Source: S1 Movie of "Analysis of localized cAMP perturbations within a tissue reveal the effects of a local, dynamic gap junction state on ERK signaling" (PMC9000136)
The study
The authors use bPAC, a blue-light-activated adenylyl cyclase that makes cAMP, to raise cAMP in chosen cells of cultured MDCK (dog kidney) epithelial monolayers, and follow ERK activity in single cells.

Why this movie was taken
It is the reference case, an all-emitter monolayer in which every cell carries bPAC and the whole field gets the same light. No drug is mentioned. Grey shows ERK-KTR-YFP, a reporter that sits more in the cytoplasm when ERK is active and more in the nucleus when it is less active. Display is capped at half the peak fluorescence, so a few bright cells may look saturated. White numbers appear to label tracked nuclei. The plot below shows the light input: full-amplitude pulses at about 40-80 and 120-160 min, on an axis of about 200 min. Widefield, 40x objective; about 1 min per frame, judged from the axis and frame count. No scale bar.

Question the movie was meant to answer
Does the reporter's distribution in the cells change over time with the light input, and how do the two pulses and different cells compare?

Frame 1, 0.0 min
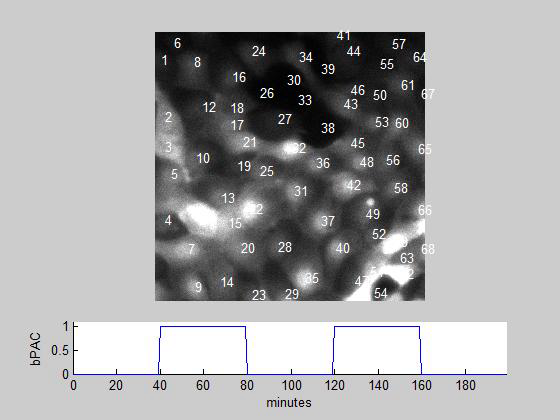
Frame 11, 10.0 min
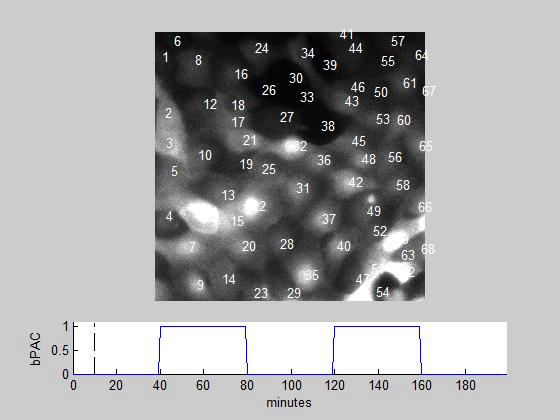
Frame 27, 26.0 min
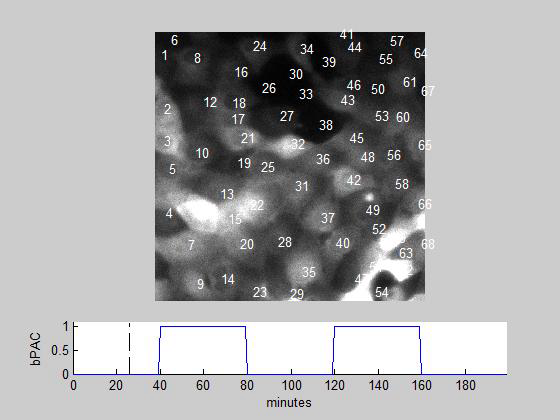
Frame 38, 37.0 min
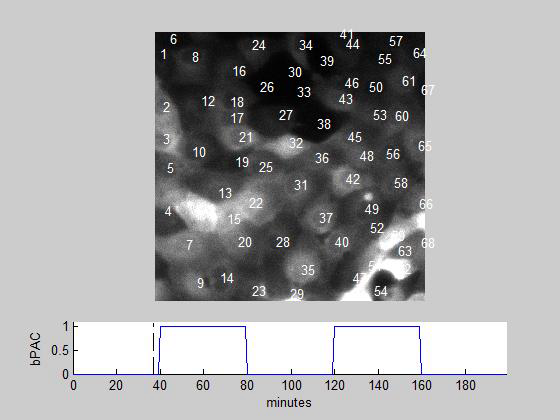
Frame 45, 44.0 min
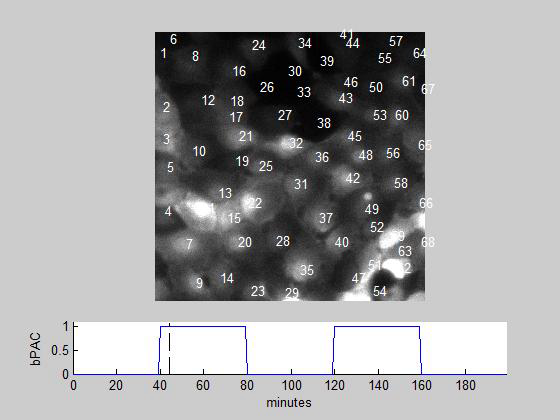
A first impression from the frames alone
Sheet opens in a partly ERK-inhibited state and releases itself in the dark. Frames: with the light trace at zero, most nuclei start about 1.5 times as bright as their surroundings. They hold for about 6 min, then lose reporter together until about 34 min. Some interiors (37, 21) end dimmer than their rims, so blur alone cannot explain it. The shape, a short hold then gradual release, resembles the releases after each pulse but is slower and starts from a shallower contrast. Inference: the cells may already carry cAMP from ambient or focusing light, or be recovering from handling, cooling or a medium change. The background does not mention this, and it changes what counts as baseline.

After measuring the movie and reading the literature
Microscope search light pre-activates cells before recording
The cells start the movie with ERK partly switched off and recover over about half an hour; the authors say this happens because the light used to find a field had already triggered the light-sensitive enzyme.

When ERK is inhibited its reporter moves into the nucleus. The first reader noticed that this bPAC-bearing sheet opens with bright nuclei before any programmed light, and that they fade over the first half hour.

The main limit comes first: the cause was not tested by a strict-dark control or exposure log, and I cannot run one. What is seen is the fade. All 25 pulse-responsive nuclei with both time windows fall, from a median nucleus/ring ratio of 1.57 to 1.10; pulse 1 brings 2.04. Without that filter, 28 of 37 traces fall, so the claim covers readable responders. Nuclei dim while ring and field brightness hardly change, which excludes bleaching and display scaling. Nuclei dimmer than their ring go from 0 to 5 of 26, so the rim inversion is real but a minority event. The size of the fall tracks the pulse-2 response (rho 0.79), which fits a shared bPAC cause but also shared reporter range.

The reader's favoured cause, cAMP from focusing light, is the authors' own. The Fig 2 legend describes a decaying transient in the first 40 minutes in some experiments and attributes it to light used while searching for cells. Fig 2B, D and E plot it, and Figs 3, 4C and S1-S5 show further examples.

The comparison cells mostly agree. Sheets lacking bPAC do not open high and fall in S1G, and are flat or fall slightly in S5A. With gap junctions blocked, receivers beside emitters are flat. Evidence that cuts the other way: one S5A sheet declines slightly; some emitters and the IBMX sheet have no opening decay, as 'some experiments' allows; and in S4 the clearest opening change is in cell 36, labelled a receiver, which would need coupling to emitters. In S2 some nuclei start dark, fill, then clear, as expected if light came just before frame 1. These movie repeats are by eye; automatic tracking failed.

The reader's remark that the opening release is slower also holds: between matched levels it is slower than after pulse 1 in 14 of 16 cells, median 7 against 4 minutes. A fall starting from rest explains this without new biology, and the mechanism is untested.

Leak activation of bPAC by imaging light is also described elsewhere. The finding is real, correctly interpreted, and already reported and explained in the source. Its use is practical: the first 20 minutes are not a settled baseline.

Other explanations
(1) Handling, cooling or medium change, about 4%: medium was replaced and imaging began at least an hour later at 37 C, and bPAC-lacking sheets show no comparable fall; but a slight fall in one S5A sheet leaves room for a small contribution. (2) Steady dark bPAC activity, about 1%: known in oocytes, but would not decay to a floor in 35 min. (3) Focus, bleaching or scaling, about 1%: ring and field stay flat while nuclei dim, and 5 of 26 invert; focus was only roughly tested. (4) Acquisition light, about 1%: DAPI every three minutes throughout, yet the signal falls.

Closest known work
PMC9000136 (source, opened): same transient and cause, plotted and explained; left over is only my matched-level slower release. PMC13360413 (opened in passages): imaging light for blue-shifted sensors causes unintended 'leak' activation of bPAC; same mechanism, different sensor and cells. PMC8522238 (opened in passages): bPAC dark activity raises resting cAMP in oocytes; steady, not decaying.

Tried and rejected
S2-S5 automatic traces discarded: fixed positions in moving cells gave a false hump near 65 min. Tracking by printed labels failed. A check used a field extending outside the image; its counts and correlation are dropped. The unselected a check set (29 of 35 fall) agrees but contains noisy traces. My earlier suggestion that averaging unequal cells explains the slow release is withdrawn: it is slower within cells. The earlier listing of S4 cell 36 without noting its receiver label is corrected.

